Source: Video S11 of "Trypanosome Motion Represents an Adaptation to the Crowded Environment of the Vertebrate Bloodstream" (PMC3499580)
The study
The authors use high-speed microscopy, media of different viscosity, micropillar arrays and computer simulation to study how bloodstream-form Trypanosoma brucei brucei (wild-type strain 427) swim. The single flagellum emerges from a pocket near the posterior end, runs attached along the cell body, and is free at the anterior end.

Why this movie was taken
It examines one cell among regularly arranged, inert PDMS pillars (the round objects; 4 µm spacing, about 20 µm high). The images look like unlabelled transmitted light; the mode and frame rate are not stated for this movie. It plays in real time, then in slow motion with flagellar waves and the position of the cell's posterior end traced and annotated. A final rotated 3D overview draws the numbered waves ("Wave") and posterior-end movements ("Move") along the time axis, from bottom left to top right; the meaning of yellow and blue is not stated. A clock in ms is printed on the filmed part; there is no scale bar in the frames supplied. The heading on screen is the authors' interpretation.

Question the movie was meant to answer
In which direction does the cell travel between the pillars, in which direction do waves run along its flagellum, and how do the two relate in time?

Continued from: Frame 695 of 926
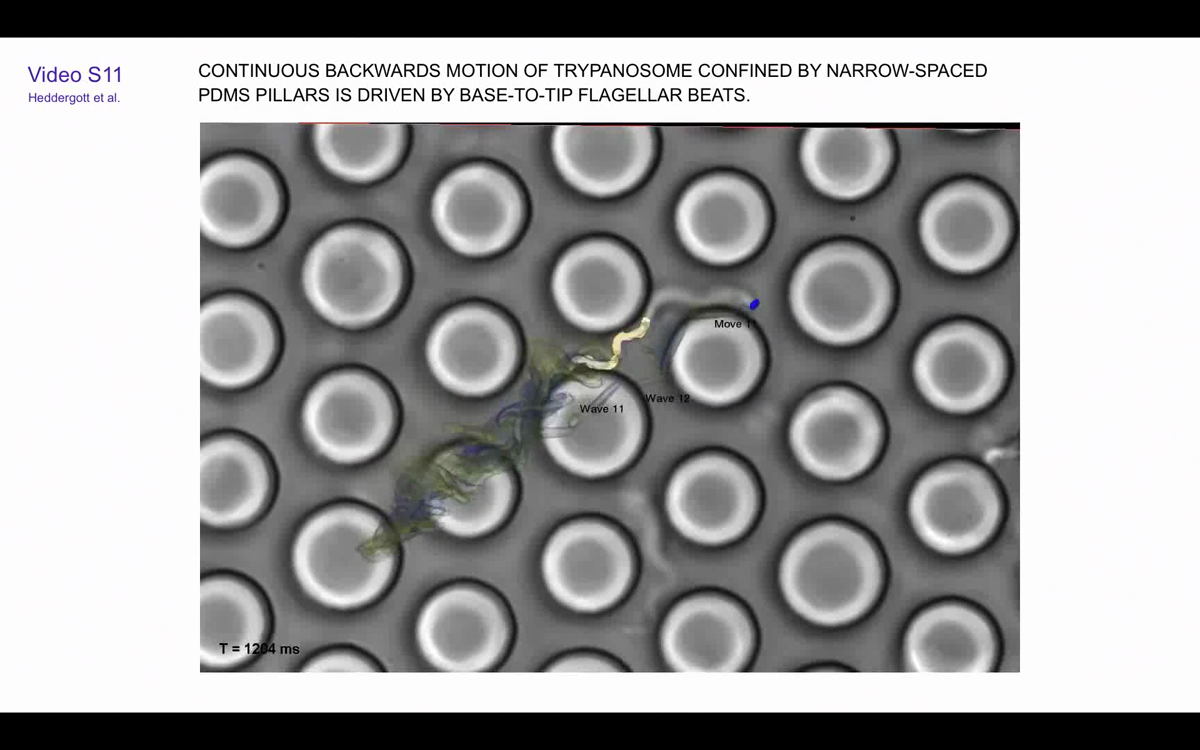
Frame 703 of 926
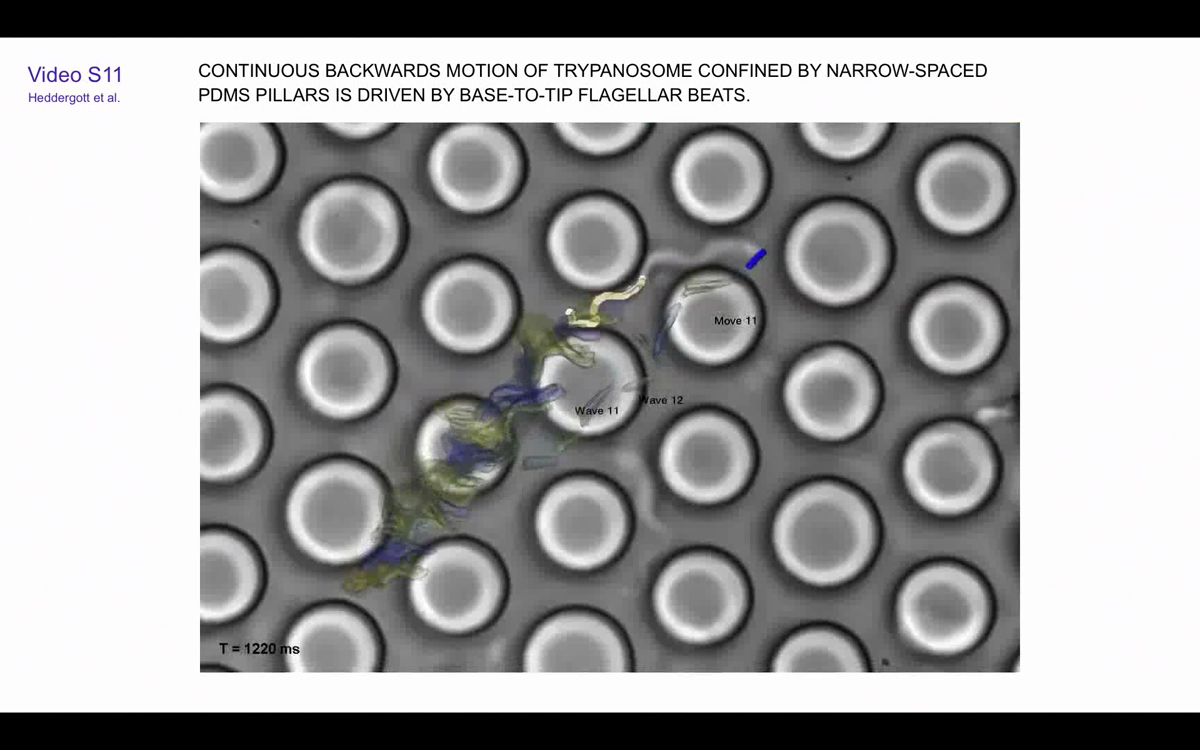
The trypanosome passes a bend a little farther along its trailing flagellum while its posterior end edges farther into the gap ahead. Only 16 ms elapse, roughly a fifth of the average beat. Measured against the neighbouring pillar, the traced kink slips about a tenth of a pillar spacing toward the free tip, which ends slightly upturned. Over the same time the Move 11 trace lengthens by about the same amount, pointing onward beside the same pillar. The direction again fits base-to-tip beating with the posterior end leading. The two shifts overlap in time, but 16 ms is too short to show which drives which, and the tilting view adds uncertainty to such small distances.

As the stacked history tilts, past bends begin to separate into alternating bands, consistent with discrete, repeated waves rather than one continuous wriggle. Most bands still overlap and carry no readable number, so they do not yet show how waves and moves align in time.

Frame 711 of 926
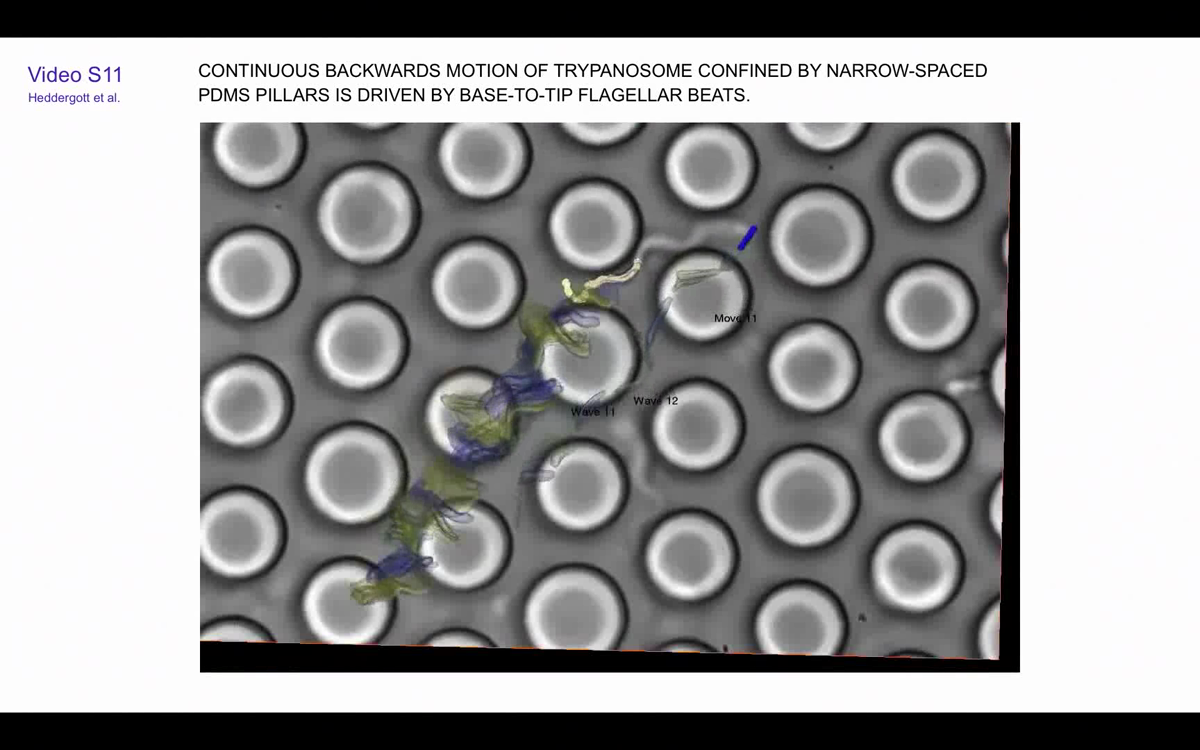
The trypanosome makes no measurable progress here: the clock is last readable at 1228 ms, only 8 ms on and less than a tenth of a typical beat. Judged against its neighbouring pillars, the posterior end stays in the same gap under Move 11, and the traced bend keeps its place on the trailing flagellum with its free tip still upturned. The tilting view could hide small shifts, so this is too brief to call a pause in the beat.

The stacked history of earlier bends now separates into clearer alternating bands, probably successive waves, lined up along the route the cell took. That supports a train of discrete bends carried along as the cell advanced, rather than one bend held against a pillar. Band widths still mix distance with time, so their unevenness cannot yet be read as a changing beat rate, and the posterior-end traces remain too faint to match wave by wave.

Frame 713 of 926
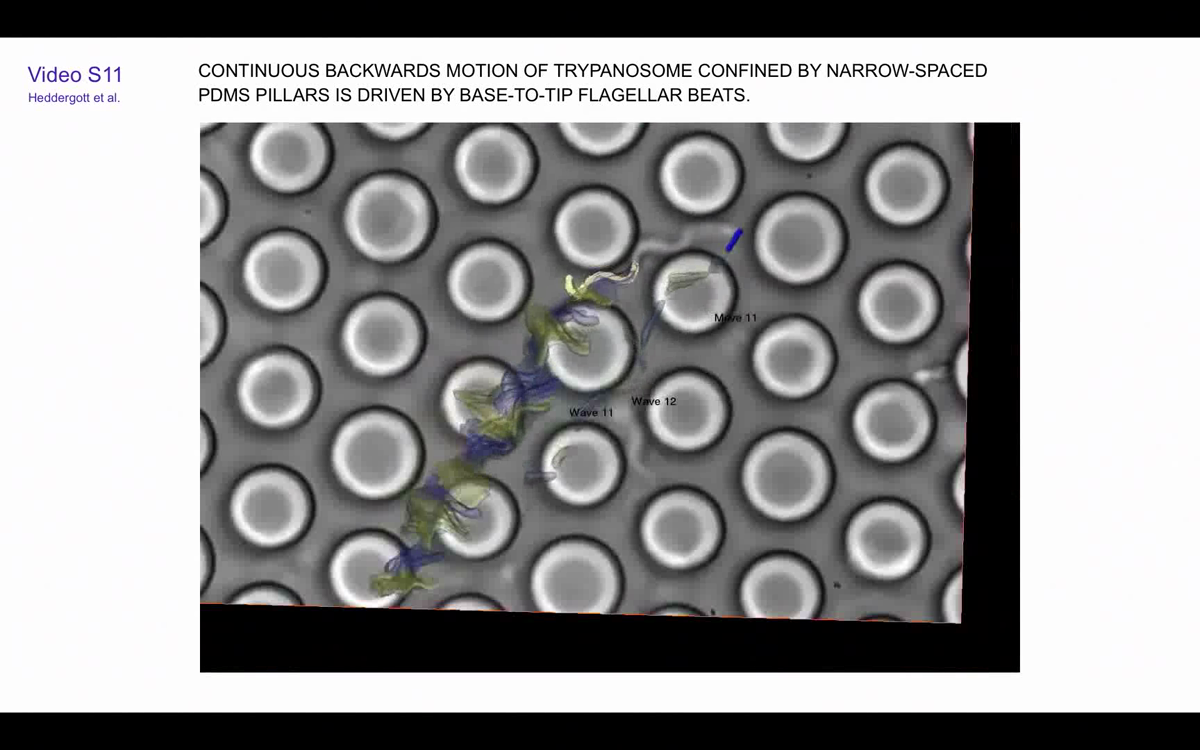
The trypanosome shows no new movement here. Its body, the traced bend on its trailing flagellum and the posterior end under Move 11 all keep their places relative to the neighbouring pillars, while cell and pillars shift and shrink together as the view tilts. With no clock readable, this says nothing about whether the beat paused.

What can be read is the cell's history. The stacked flagellar bends now form roughly ten alternating bands, about what a dozen numbered waves should leave if each band is one wave. A sparser, faint row of posterior-end traces runs roughly parallel on the leading side. That fits a cell whose posterior end and beating flagellum advanced together, posterior-first, with repeated bends rather than one sustained push. It does not yet show timing: distance and time remain mixed along the stack, so the bands cannot be paired with individual moves, nor can they show whether waves start at the base.

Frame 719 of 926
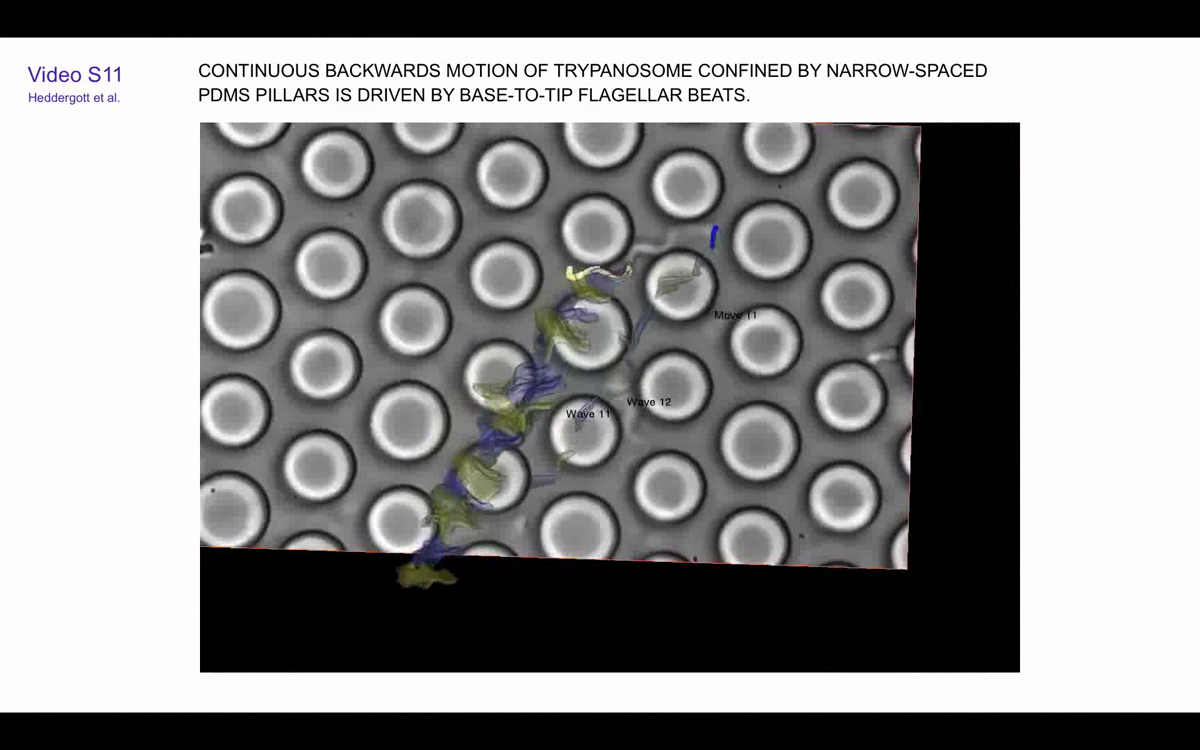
The trypanosome makes no clear forward progress. Its posterior mark, still under Move 11, swings more upright beside the same pillar late in the interval, while a neighbouring cell's faint tail fades. Together these suggest the film advanced slightly, so the leading end may be reorienting in its gap, as before earlier advances. With no readable clock and a turning view, that remains tentative, and no new wave can be followed.

The stacked flagellar bends now extend past the edge of the filmed field, where the cell was not swimming, so much of the stack's length must be time rather than distance. I therefore leaned too hard on its alignment with the route; the evidence for travel remains the slow-motion footage. The alternating bands still fit repeated, discrete beats, with fainter posterior-end traces accumulating alongside, but individual waves and moves cannot yet be paired.

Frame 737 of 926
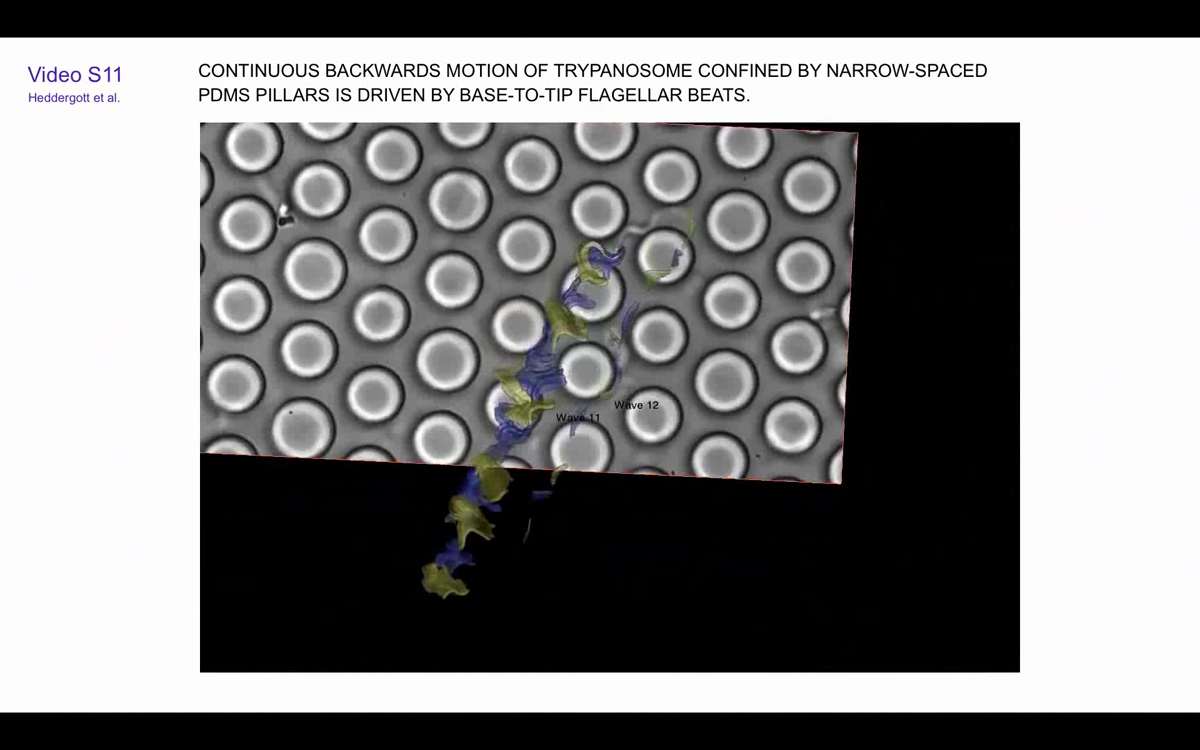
The trypanosome appears to finish one posterior-end movement without gaining further ground. The Move 11 mark disappears early in the interval, leaving a fainter trace in the alternate shade at the same place. This is probably Move 11 itself, now part of the stacked record: the segment before it, Move 10, has the other shade and Move 9 the same one. No later move is drawn. Late on, the traced trailing flagellum looks more tightly arched, perhaps a bend reaching the free tip, but the turning view could produce the same change. With no readable clock, neither beat rate nor delay can be measured.

The accumulated posterior-end traces now separate into short, alternating segments beside the broader flagellar bands. This fits a posterior end that shifts in episodes while bends repeatedly sweep the flagellum, as expected if an elastic body passes on thrust unevenly among pillars. Because the authors chose where each segment begins and ends, the pattern supports rhythmic pairing without independently proving it, and does not show where waves start.

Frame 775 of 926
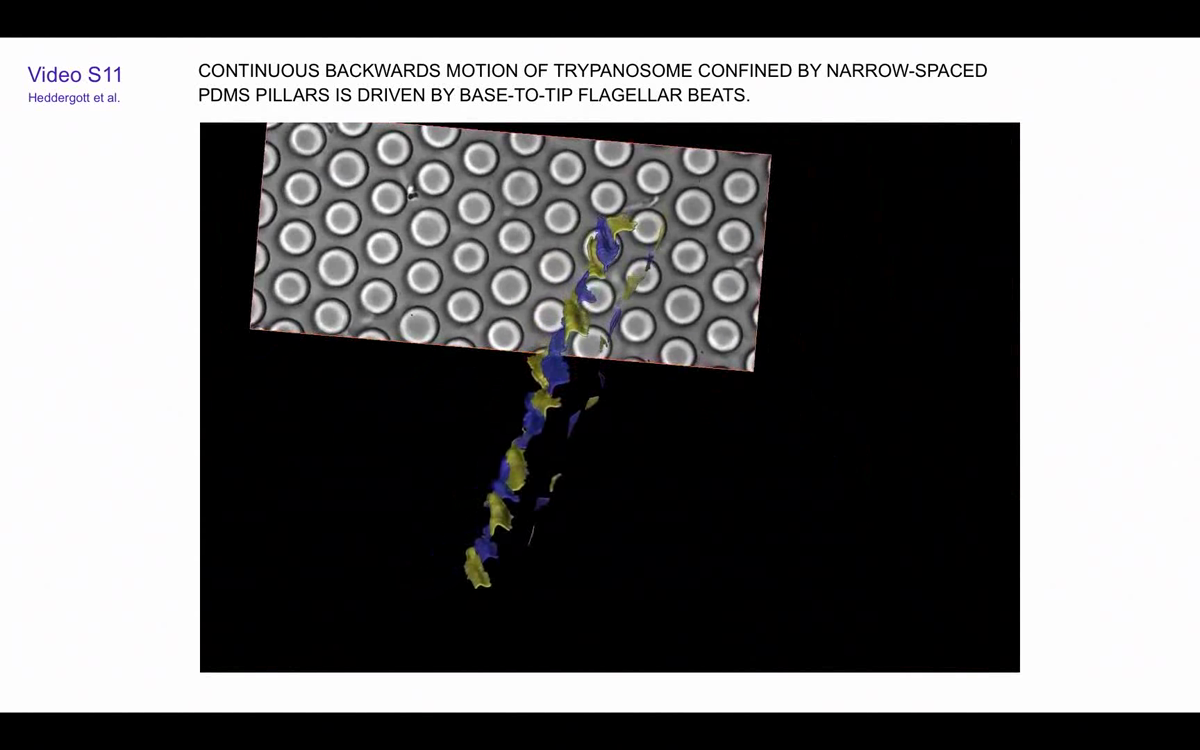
The trypanosome appears to begin another beat as the previous bend nears the free tip. Early in the interval, a newly traced bend in the alternate shade covers the cell portion arching over the pillar nearest the posterior end, on the base side of the older bend. That order again fits base-to-tip travel. The posterior end stays beside the same pillar, so this bend brings no clear advance, and without a readable clock its lag cannot be measured.

The history now separates into about a dozen flagellar bands and a nearly equal row of short posterior-end segments. Neighbouring bands overlap in places, as expected if one bend is still leaving the tip while the next forms. Gaps between the posterior segments suggest pauses, probably while the elastic body and pillars take up thrust, though the end may simply have been untraceable then. Similar counts favour roughly one move per beat, but the perspective prevents secure pairing, and the waves' start at the base remains unseen.

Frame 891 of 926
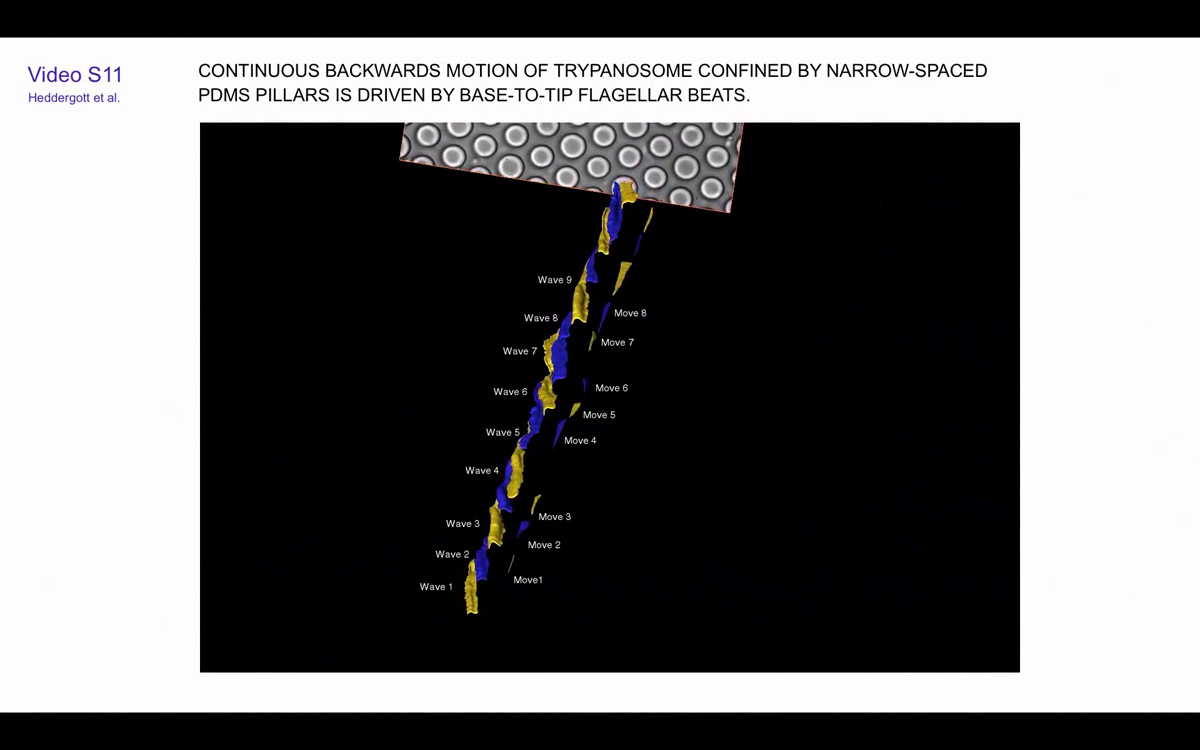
The trypanosome's past behaviour can now be ordered: the bends follow one another almost without a break, whereas the posterior end moves in short, unequal episodes. No new swimming is shown; the history stretches out along time and gains numbers through Wave 9 and Move 8. Each numbered move lies beside its same-numbered wave, mostly toward the later part of that band. This fits the slow-motion footage, where Move 1 was marked after Wave 1 had already travelled rearward, and supports roughly one move per beat.

The longest gap, between Moves 3 and 4, matches the pause in which beating continued without progress. Move 6 leaves only a thin sliver because it was brief and ran sideways, and the broad segment after Move 8 matches the fastest advance. Probably the elastic body and pillars decide when, and how far, an unevenly timed but unbroken beat pushes the cell. The oblique view also separates tail from posterior end in space, so delays are better taken from the clocked footage than from this record, and the waves' start at the base remains unseen.

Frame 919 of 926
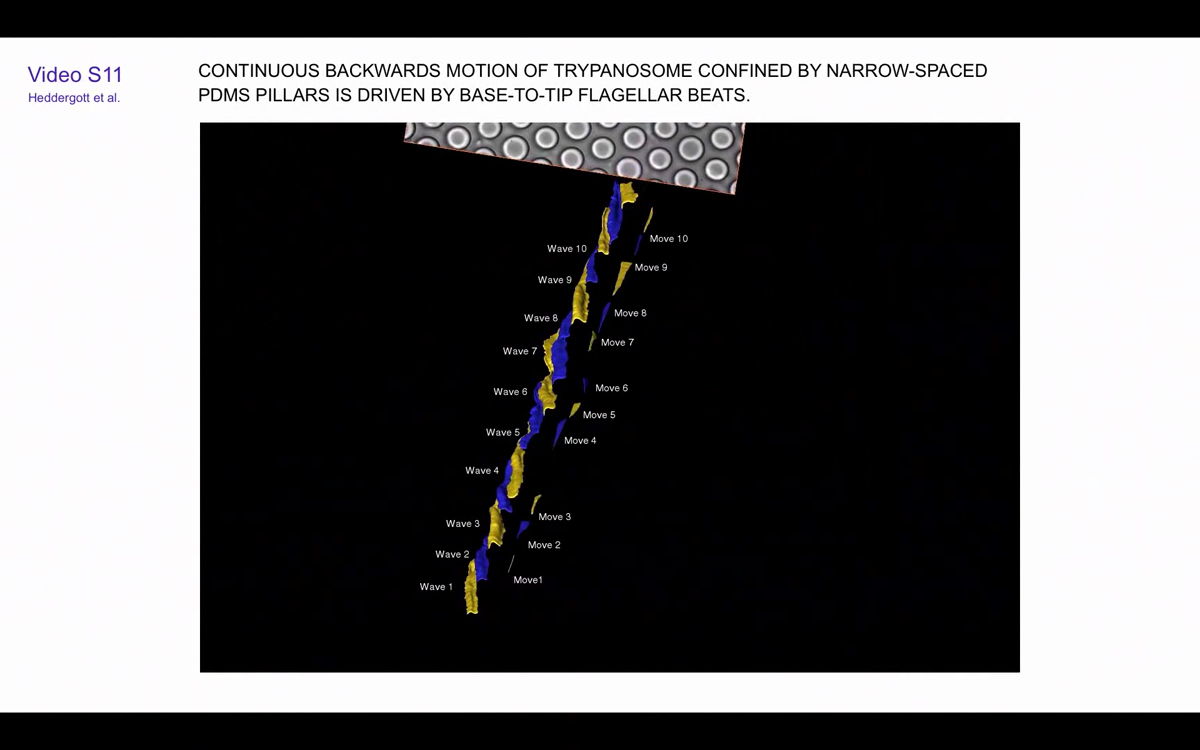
The trypanosome's record now carries its pairing through Wave 10 and Move 10, with no new swimming shown: each bend running down the flagellum is accompanied by a short posterior-end movement, usually toward or after the end of that wave's band. The broad segment I linked to the fastest advance is now confirmed as Move 9. Wave 10 leaves a short band, partly overlapped by its neighbours, in line with the quicker succession seen late in the footage. The last bands have fewer posterior segments beside them, perhaps because movement lags the bend and recording stopped first.

Overall, the movie supports posterior-first travel with bends running toward the trailing tip, roughly one move per wave but of unequal size. In the clocked footage each move began about 35–165 ms after its wave was first traced, so move follows bend, but with no fixed lag. Probably the dynein-driven beat sets the rhythm, while body elasticity and pillar contacts set each step. The pairing relies on the authors' tracing in one cell, and initiation at the flagellar base is inferred rather than seen.

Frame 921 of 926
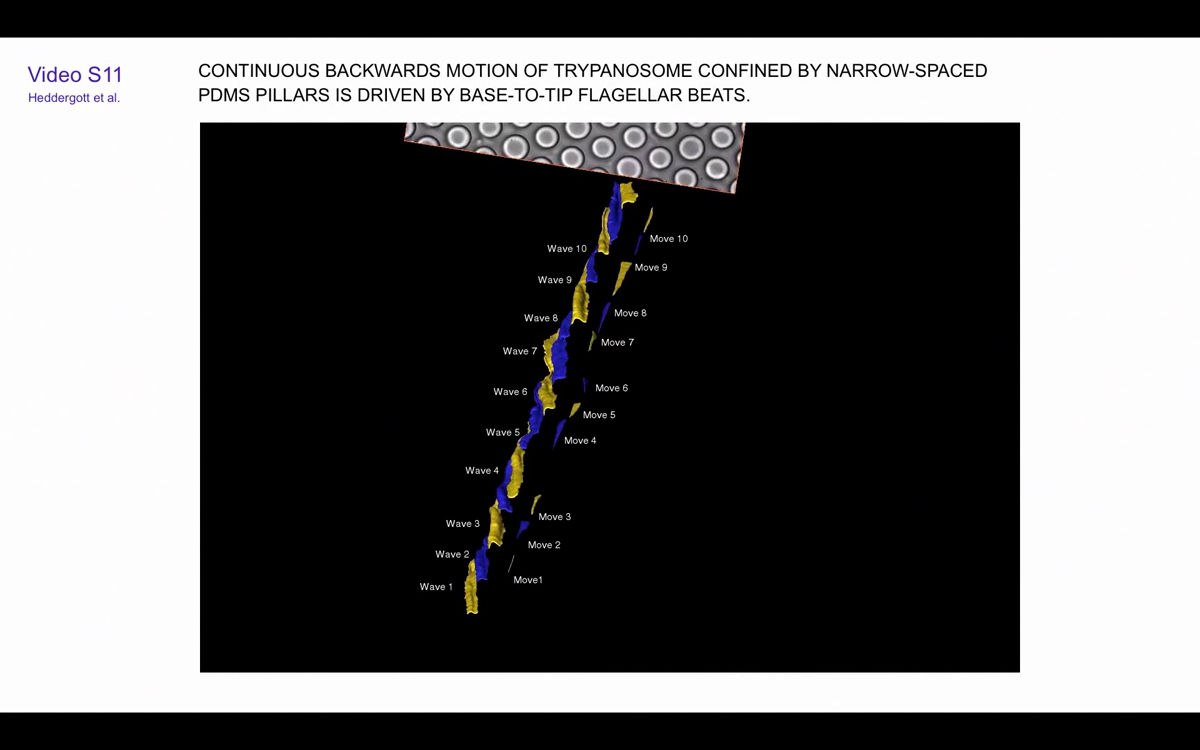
The trypanosome shows no new behaviour: every flagellar band, posterior-end segment and label keeps its place, so this is a held view of the finished record and says nothing about whether the cell had stopped beating.

The still record does allow one check. The two shades alternate from beat to beat, so about three bends follow Wave 10, but only one posterior-end segment is visible after Move 10, in the odd-numbered shade and therefore presumably Move 11.

That leaves the final bends without visible matching moves. Probably the elastic body and pillars were still absorbing their push when tracing ended, but untraceable posterior positions would look the same. Roughly one move per beat still holds for the first ten or eleven beats of this one cell; the waves' start at the flagellar base remains inferred.

